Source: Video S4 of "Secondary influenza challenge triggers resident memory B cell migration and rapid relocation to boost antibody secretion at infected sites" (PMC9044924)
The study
The authors use two-photon microscopy of live lung slices from influenza-infected mice to follow resident memory B (BRM) cells and plasma cells, in the memory phase and after a second infection, and test what controls their behaviour.

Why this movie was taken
It belongs to a cell-transfer experiment. CD19-/- mice, whose own B cells fail to form mature germinal centres, received GFP+ B cells intravenously, were infected intranasally with influenza 24 h later, and their lungs were imaged 42 days after infection, with no second infection. The file opens with a title card, then shows one zoomed field. Green: a GFP+ BRM cell. Blue: collagen, seen by second harmonic signal. White dashed line: the alveolar border, drawn from the collagen signal. Z depth 85 µm; scale bar 20 µm; clock in minutes, reading 61 min in the last frame. The frame interval is not given for this movie.

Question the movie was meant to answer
In the memory phase, how does a transferred B cell in the lung behave over time, in position and shape, relative to the alveolar border?

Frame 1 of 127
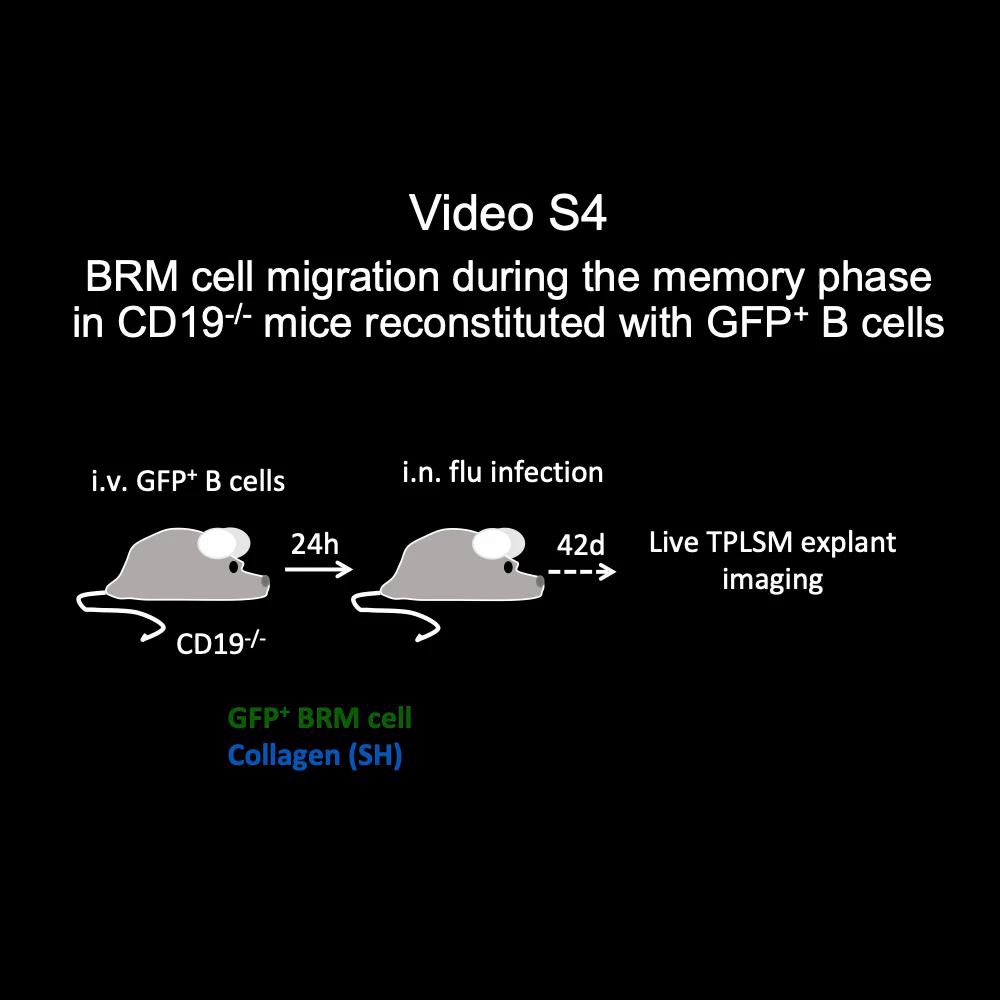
The system is a mouse lung six weeks after influenza, in which donor B cells have settled as resident memory B (BRM) cells among the alveoli. Alveoli are air sacs with very thin walls of epithelium and capillaries, held up by collagen fibres whose second harmonic signal will mark the alveolar border. From other work, influenza infection drives B cells through germinal centres, and some of the resulting memory cells stay in the lung without recirculating, ready to become antibody-secreting plasma cells if virus returns. CD19 amplifies B cell receptor signalling, so the CD19-/- host's own B cells form mature germinal centres poorly, and the transferred GFP+ cells probably supply most of the BRM cells here. GFP reports donor origin; it does not by itself show memory state or viral specificity.

The movie will test whether such a cell patrols or stays put when no new infection is recruiting it. Lymphocytes crawl by actin protrusion in front and myosin contraction behind, so shape change and displacement should be read separately.

This frame is a title card giving the schedule of transfer, infection 24 h later and explant imaging at day 42. Infectious virus has normally been cleared by then, so the tissue is presumably resting, but no cell is visible yet.

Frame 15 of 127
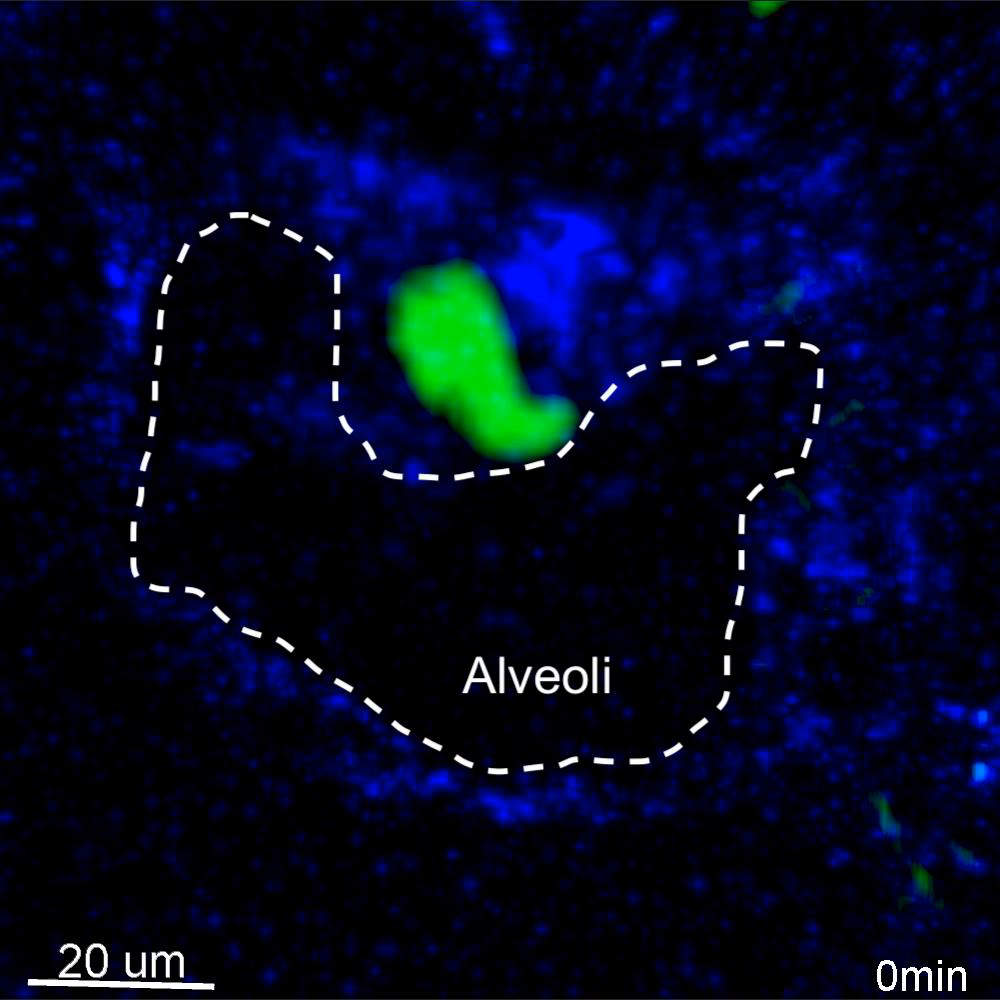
The donor B cell starts on the tissue side of the alveolar border, in a spur that bulges into the airspace, rather than in the airspace itself. Its GFP-filled body lies beside a dense patch of collagen, and its narrower, hooked end almost touches the border. This suggests an interstitial cell close to the epithelium, where inhaled virus would first infect. No epithelial or vessel marker is shown, however, so this flat view cannot tell interstitium from a capillary or show contact with epithelial cells.

The cell is polarised: about 25 µm long and 10–12 µm across at its wide end, against roughly 7–10 µm for a rounded resting lymphocyte. Actin and myosin probably maintain this stretched shape, although fluorescence blur enlarges it and two touching cells are not excluded. The hooked end could be a probing protrusion or a trailing uropod; only its later movement can tell. The clock reads 0 min, so this is the starting position, with no migration shown yet.

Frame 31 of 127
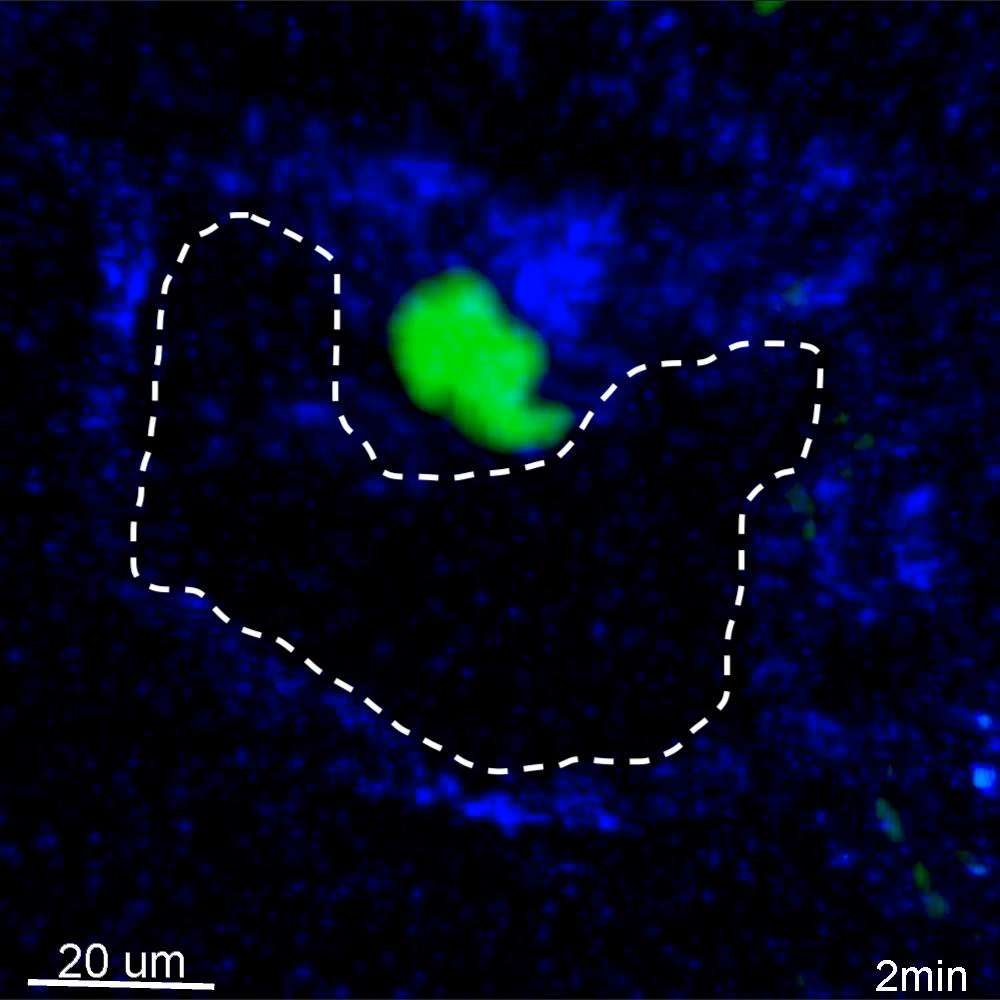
The donor B cell is remodelling its shape without travelling. In two minutes its flank has pushed out by about 3–4 µm toward the dense collagen patch, while its far edge and hooked end have each moved by roughly a micrometre or less. The collagen itself shifts slightly, so movements that small could be tissue drift, but the new bulge is too large and local for that.

Cytoplasm is probably flowing into a side protrusion, driven by actin polymerisation or by myosin pressure as in a bleb; GFP fills the cytoplasm and cannot separate the two. The cell rolling in depth, or a touching second cell shifting, could also give this outline.

The hooked end slims a little but still lies beside the alveolar border. It has neither led nor trailed a displacement, so whether it is a front or a uropod stays open. The cell remains on the tissue side, and its motor machinery is probably active, though two minutes cannot tell probing in place from the start of a turn.

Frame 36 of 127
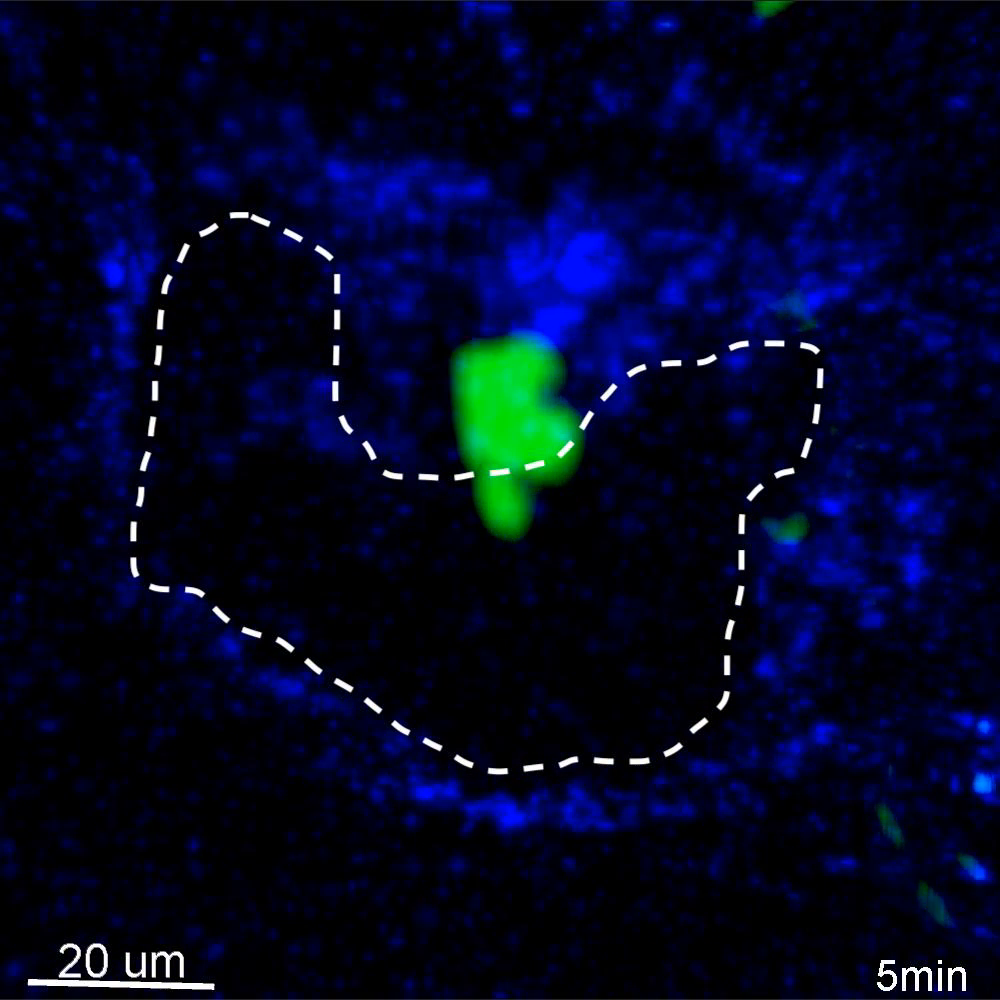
The donor B cell has begun to move toward the alveolar border, but the hooked end is not what leads it across. In about three minutes its body moves roughly 8 µm toward the border, near 2.5 µm/min. The opposite end withdraws by about 7 µm, and the neighbouring collagen does not shift with it, so tissue drift cannot explain this. By 3 min the cell has drawn the hook into a squarer body, and the earlier bulging probably preceded this reshaping.

Advance is not steady. The cell pushes a lobe about 5 µm across the border at 4 min, draws it back while its rear stretches out again and the former hook side bulges over the line, then pulls in the rear and sends out a finger about 5–6 µm wide and 7 µm past the line. This finger rises roughly 6–7 µm along the border from the old hook, so the cell has made a new front; the hook was neither a lasting front nor a trailing uropod. Actin probably drives these competing protrusions, with myosin retracting the losers and the rear.

The finger may probe the epithelial surface or enter the airspace. The border is a fixed line drawn from collagen, so a thin wall overlapping in depth is also possible. Most of the body remains on the tissue side.

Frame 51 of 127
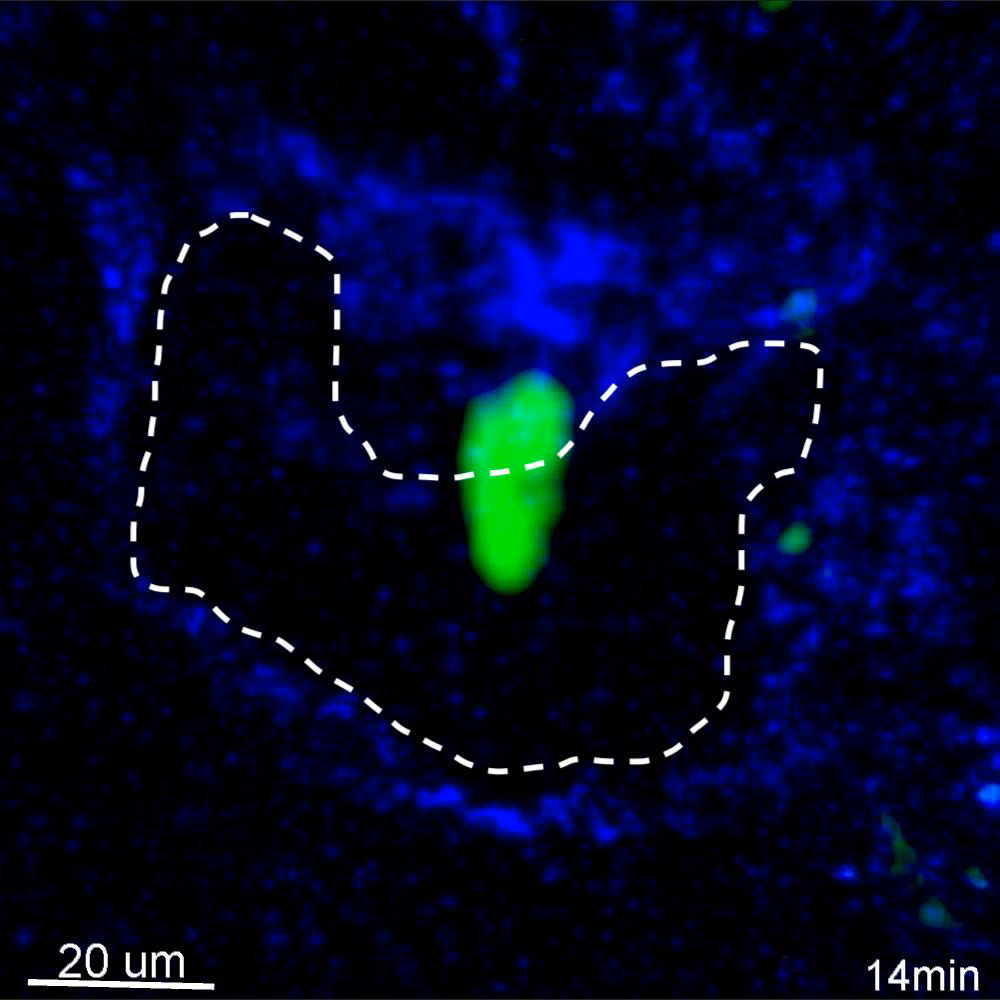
The donor B cell probes across the alveolar border, withdraws, then pushes across again with about half its outline. By 7 min its finger reaches roughly 11 µm past the line and broadens at its base until over half the outline lies beyond it, but by 9 min the cell has pulled most of this back and spread an arm the opposite way, deeper into the tissue spur. It is compact against the border at 11 min, sends out a new finger by 13 min, then widens it into a broad front about 13 µm past the line as its rear retracts by 4–5 µm.

The move I called migration at 5 min was therefore one stroke of a reversible search. Polarity probably resets as actin-driven fronts compete and myosin withdraws the loser. Both pushes bring part of the body and not only a finger, yet the first reversed within about two minutes, so the second need not be lasting. The two fingers rise at nearly the same site, perhaps a path of low resistance.

Going back and forth without a new infection fits local patrol. Whether the advanced half lies in the airspace or along an overlapping wall remains unresolved.

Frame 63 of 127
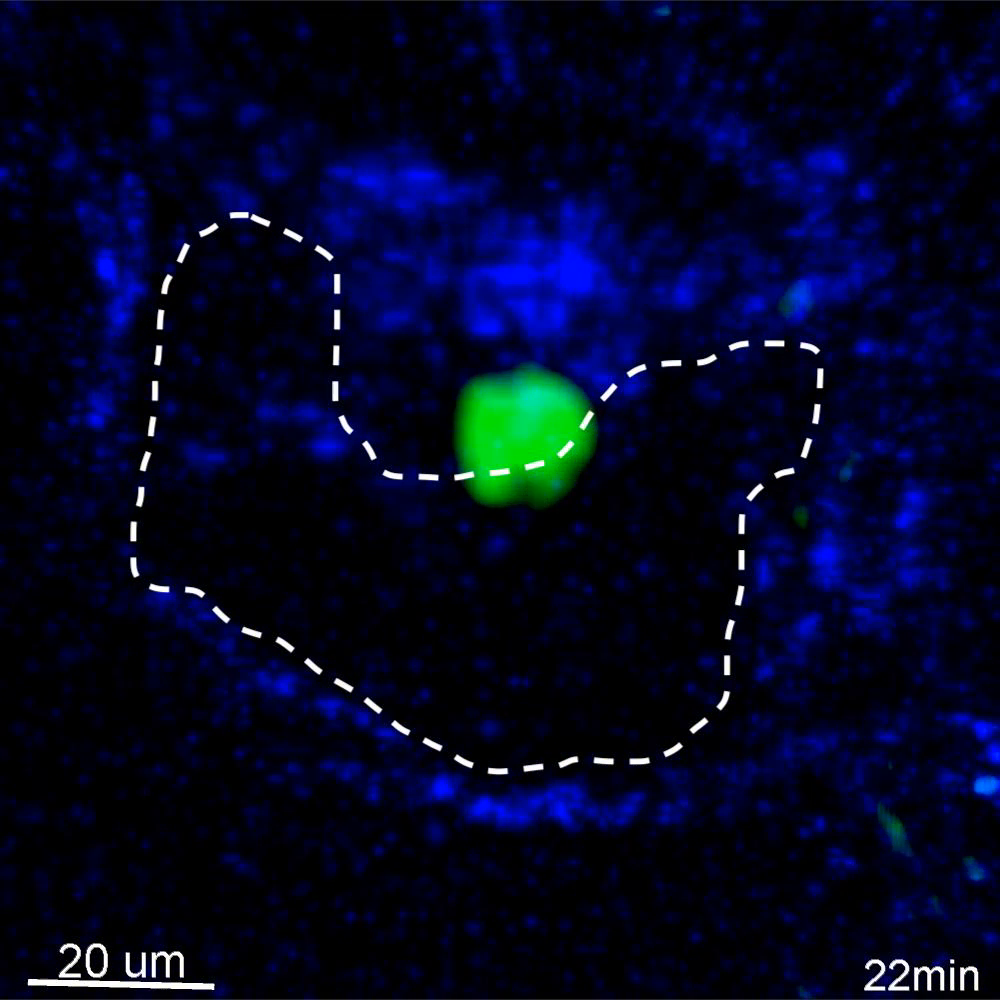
The donor B cell abandons its advance and gathers back at the alveolar border, so it is holding a position rather than crossing. At 16 min it is stretched to about 27 µm, with a curved finger reaching about 15 µm past the line and a slight waist where it crosses. By 18 min it has drawn half of that finger back; it extends again to roughly 11 µm at 19 min, then withdraws in steps to about 4 µm and rounds up, about 15 µm across, by 22 min.

Its tissue-side end stays within 1–2 µm of the same place, so the cell stretches and recoils from a fixed rear. That end is probably anchored, perhaps by integrins on the matrix, while actin extends the front and myosin recoils it. The waist hints at a narrow gap that the bulky nucleus may not pass, although bending around the wall's edge would look similar.

Such repeated probing lets a resident cell sample its surroundings without leaving, but no antigen contact is visible.

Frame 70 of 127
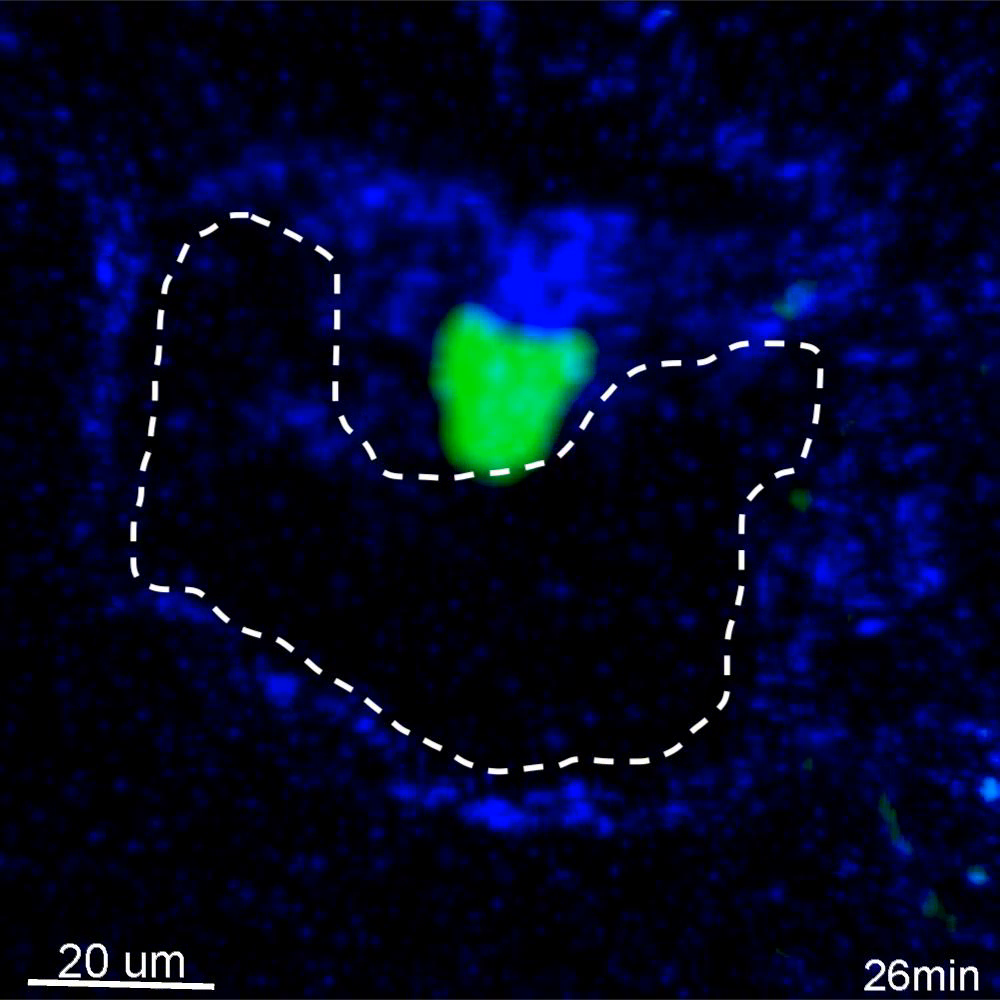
The donor B cell reverses polarity, giving up its probe past the alveolar border and spreading back into the tissue spur. It first tries a new place, reaching about 7–8 µm past the line by 23 min some 5–6 µm along the border from its long finger, while a second lobe grows the opposite way, toward the dense collagen. Within about two minutes the tissue-side lobe wins: it widens to roughly 16 µm, and the probe shrinks to 1–2 µm past the line by 25 min. Actin probably drives the new front while myosin pulls in the loser.

By 26 min the tissue-side edge has advanced 6–7 µm, so any anchor I proposed there was temporary. That edge is now notched against the collagen patch, with a lobe on either side. The fibres probably block the middle, although overlap in depth could look similar.

The cell's outline grows by about a third and its total GFP by about 40% within four minutes, too fast for growth or synthesis, so more of the cell has probably come into the imaged depth or turned toward the view. The retracted probe was dimmer than the body, which fits a thin part or one at another depth. Patrol remains local.

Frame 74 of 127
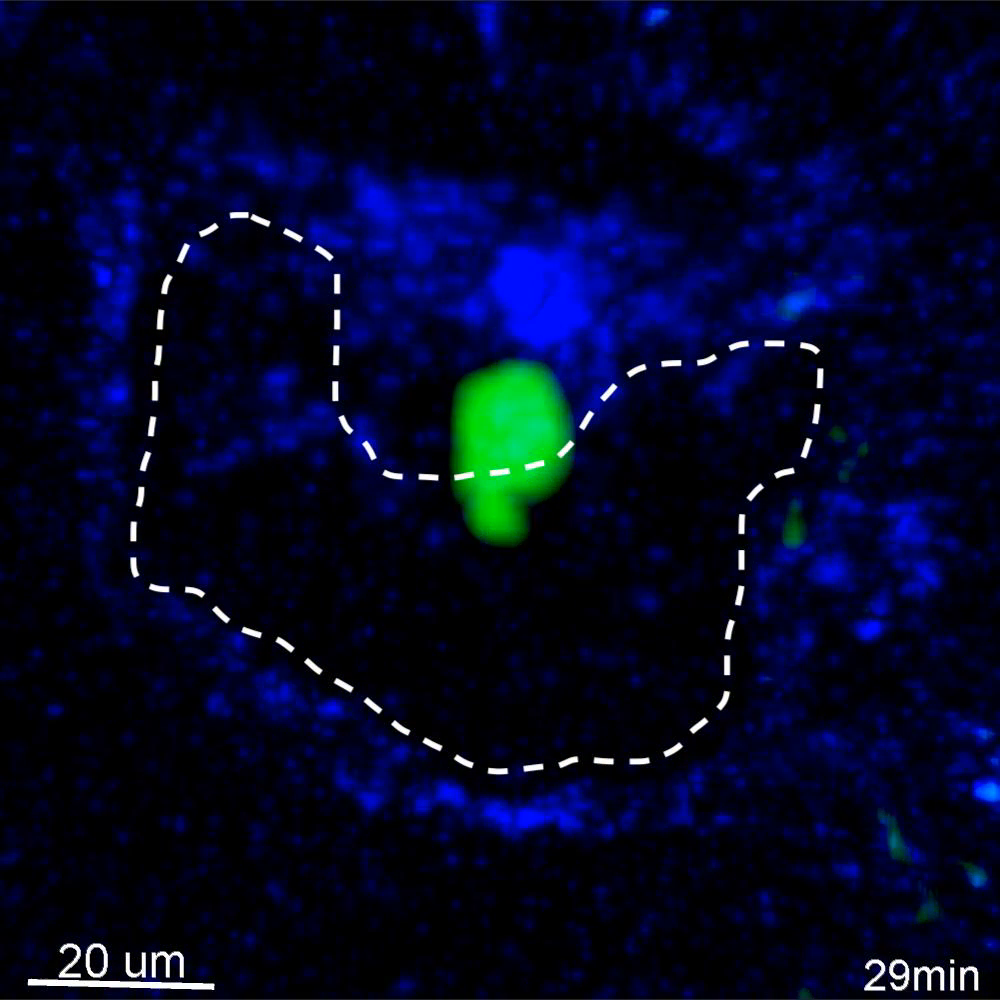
The donor B cell reverses again, dropping its front in the tissue spur and probing past the alveolar border for another round. From 26 to 27 min the two lobes flanking the collagen begin to draw back while the opposite end stays at the border. By 28 min the notch is gone and the cell is compact, about 15 µm across. Only then, within about a minute, does it send out a blunt finger, 6–7 µm wide and reaching 7–8 µm past the line. Its tissue-side edge has now withdrawn about 6 µm, undoing the earlier spread.

Retraction before protrusion suggests that myosin contraction clears the old front and may help push cytoplasm into the new one, with actin extending it; a pressure-driven bleb is also possible. The finger is nearly as bright as the body, unlike the last probe, so it is probably thicker or closer to the same depth. The bulk remains tissue-side, consistent with continued local patrol.

